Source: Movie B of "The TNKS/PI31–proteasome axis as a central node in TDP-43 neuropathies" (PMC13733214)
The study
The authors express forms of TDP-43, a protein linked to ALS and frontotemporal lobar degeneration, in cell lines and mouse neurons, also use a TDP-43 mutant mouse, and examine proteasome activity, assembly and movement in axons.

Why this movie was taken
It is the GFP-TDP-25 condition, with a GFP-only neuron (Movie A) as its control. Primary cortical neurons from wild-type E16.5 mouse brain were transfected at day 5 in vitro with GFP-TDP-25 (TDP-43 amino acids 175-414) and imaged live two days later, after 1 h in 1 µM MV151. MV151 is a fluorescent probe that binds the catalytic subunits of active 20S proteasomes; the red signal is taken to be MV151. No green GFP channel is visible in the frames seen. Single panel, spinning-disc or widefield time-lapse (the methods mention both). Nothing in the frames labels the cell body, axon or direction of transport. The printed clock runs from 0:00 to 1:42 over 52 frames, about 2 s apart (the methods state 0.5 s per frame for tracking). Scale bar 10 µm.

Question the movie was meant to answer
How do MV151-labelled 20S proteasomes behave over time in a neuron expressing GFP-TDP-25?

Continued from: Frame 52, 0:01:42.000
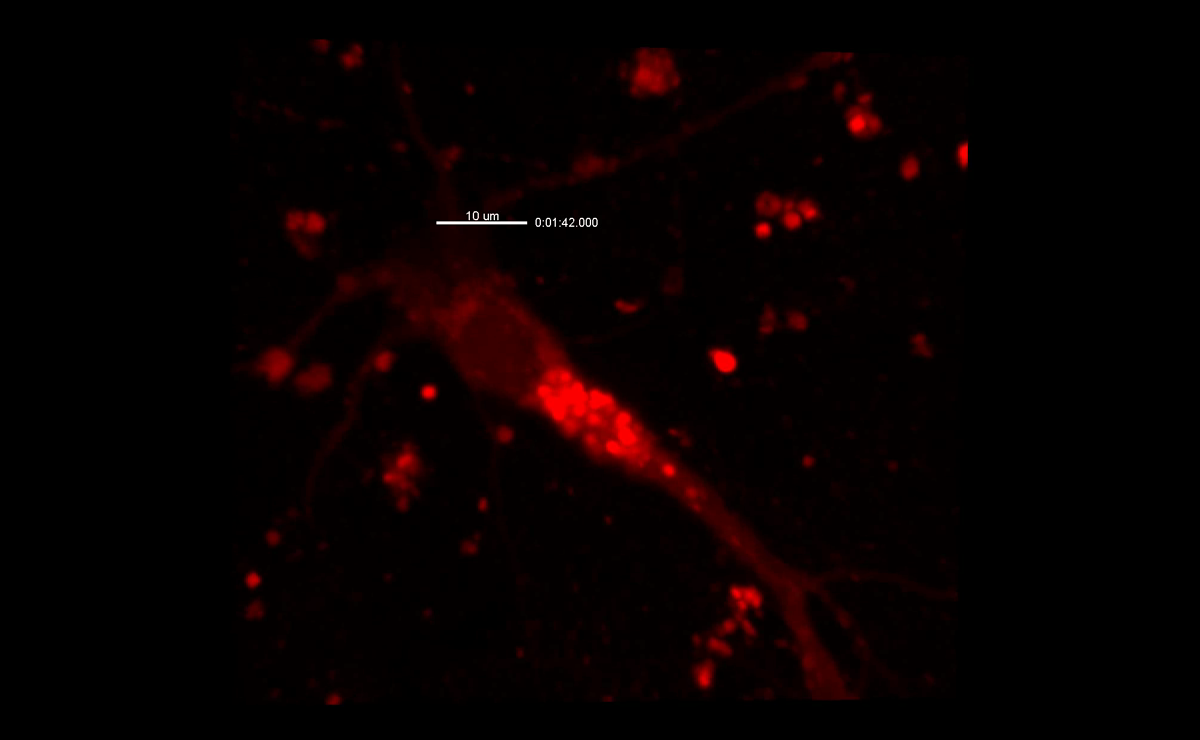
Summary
Neurons degrade many proteins with proteasomes, and MV151 reports their active 20S cores. Dispersed cores diffuse, and work in other neurons shows that some travel with motor-driven cargo. This neuron held a diffuse MV151 pool in its soma and processes, plus bright, micrometre-sized granules packed between the presumed nucleus and the thickest process. These granules could be proteasome assemblies or probe-filled organelles.

From 0:00 to 1:42 the cluster stayed in place while its granules jostled by fractions of their width. Dimmer granules moved farther. One went about 2 µm outward past the brightest file granule by 0:24, parked, then returned to the cluster from 1:14 to 1:28. A faint speck came about 2 µm toward the soma between 0:22 and 0:38. Another granule left that spot by 0:54 and moved about 4 µm outward, most of it in a run at about 0.25 µm/s from 1:24 to 1:34. On a side branch, one moved about 2 µm toward the branch point by 1:18. In the file itself, the dimmer granule stepped outward 0.7 µm, slipped back, and crept outward again from about 1:26. The diffuse pool showed no clear redistribution.

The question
The movie answers partly. Labelled granules in this neuron behaved in two ways. The large packed ones stayed local: the cluster is in the same place at 0:00, 0:54 and 1:42. A few dim ones made slow runs of 2 to 4 µm, outward and inward, with long pauses. The gap between the two main file granules went from 1.7 µm at 0:00 to 2.4 µm at 0:14, 1.8 µm at 1:22 and 3.1 µm at 1:42. So movement of labelled material is not abolished. Single proteasomes in the diffuse pool, and dim or fast carriers sampled every 2 s, cannot be followed. Axonal transport is untested because no axon is identified. The companion GFP-only movie also shows mostly stationary granules with a few slow movers, but carries no scale or clock. With one cell per condition and no visible GFP, these movies cannot show that TDP-25 restricts movement.

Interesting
1. The bright granules gather on one side of the presumed nucleus, and similarly bright bodies lie outside the cell. They could be lysosomes, an aggresome-like deposit or nonspecific probe uptake. TDP-25 inclusions in other neurons are enriched in largely stalled 26S proteasomes (PMC9171420), but no inclusion is visible here. The GFP-only neuron lacks such a packed cluster, while the neurons in the full-length TDP-43 movie have bright masses too, so it need not be specific to TDP-25. Imaging GFP-TDP-25, LAMP1, a centrosome marker and 20S antibody together, with an inhibitor pre-block of MV151, would test this.

2. Dim granules pass stationary bright ones in both directions, and one goes out, waits about 50 s and returns. This suggests bidirectional motor transport of a mobile subset beside tethered neighbours. I am confident of the movement but not its motor. Faster imaging with kymographs, nocodazole and dynein or kinesin inhibition would distinguish motors from wandering.

3. The presumed nucleus is dimmer than the surrounding cytoplasm. In other cells related probes label nucleus and cytoplasm diffusely, with weaker nonspecific perinuclear staining (PMC6710370), so active cores could be fewer in this nucleus, or cytoplasmic membranes could retain probe. Confidence is low, since cell thickness and focus matter. A nuclear dye, z-stacks and 20S staining, compared with GFP-only neurons, would test it.

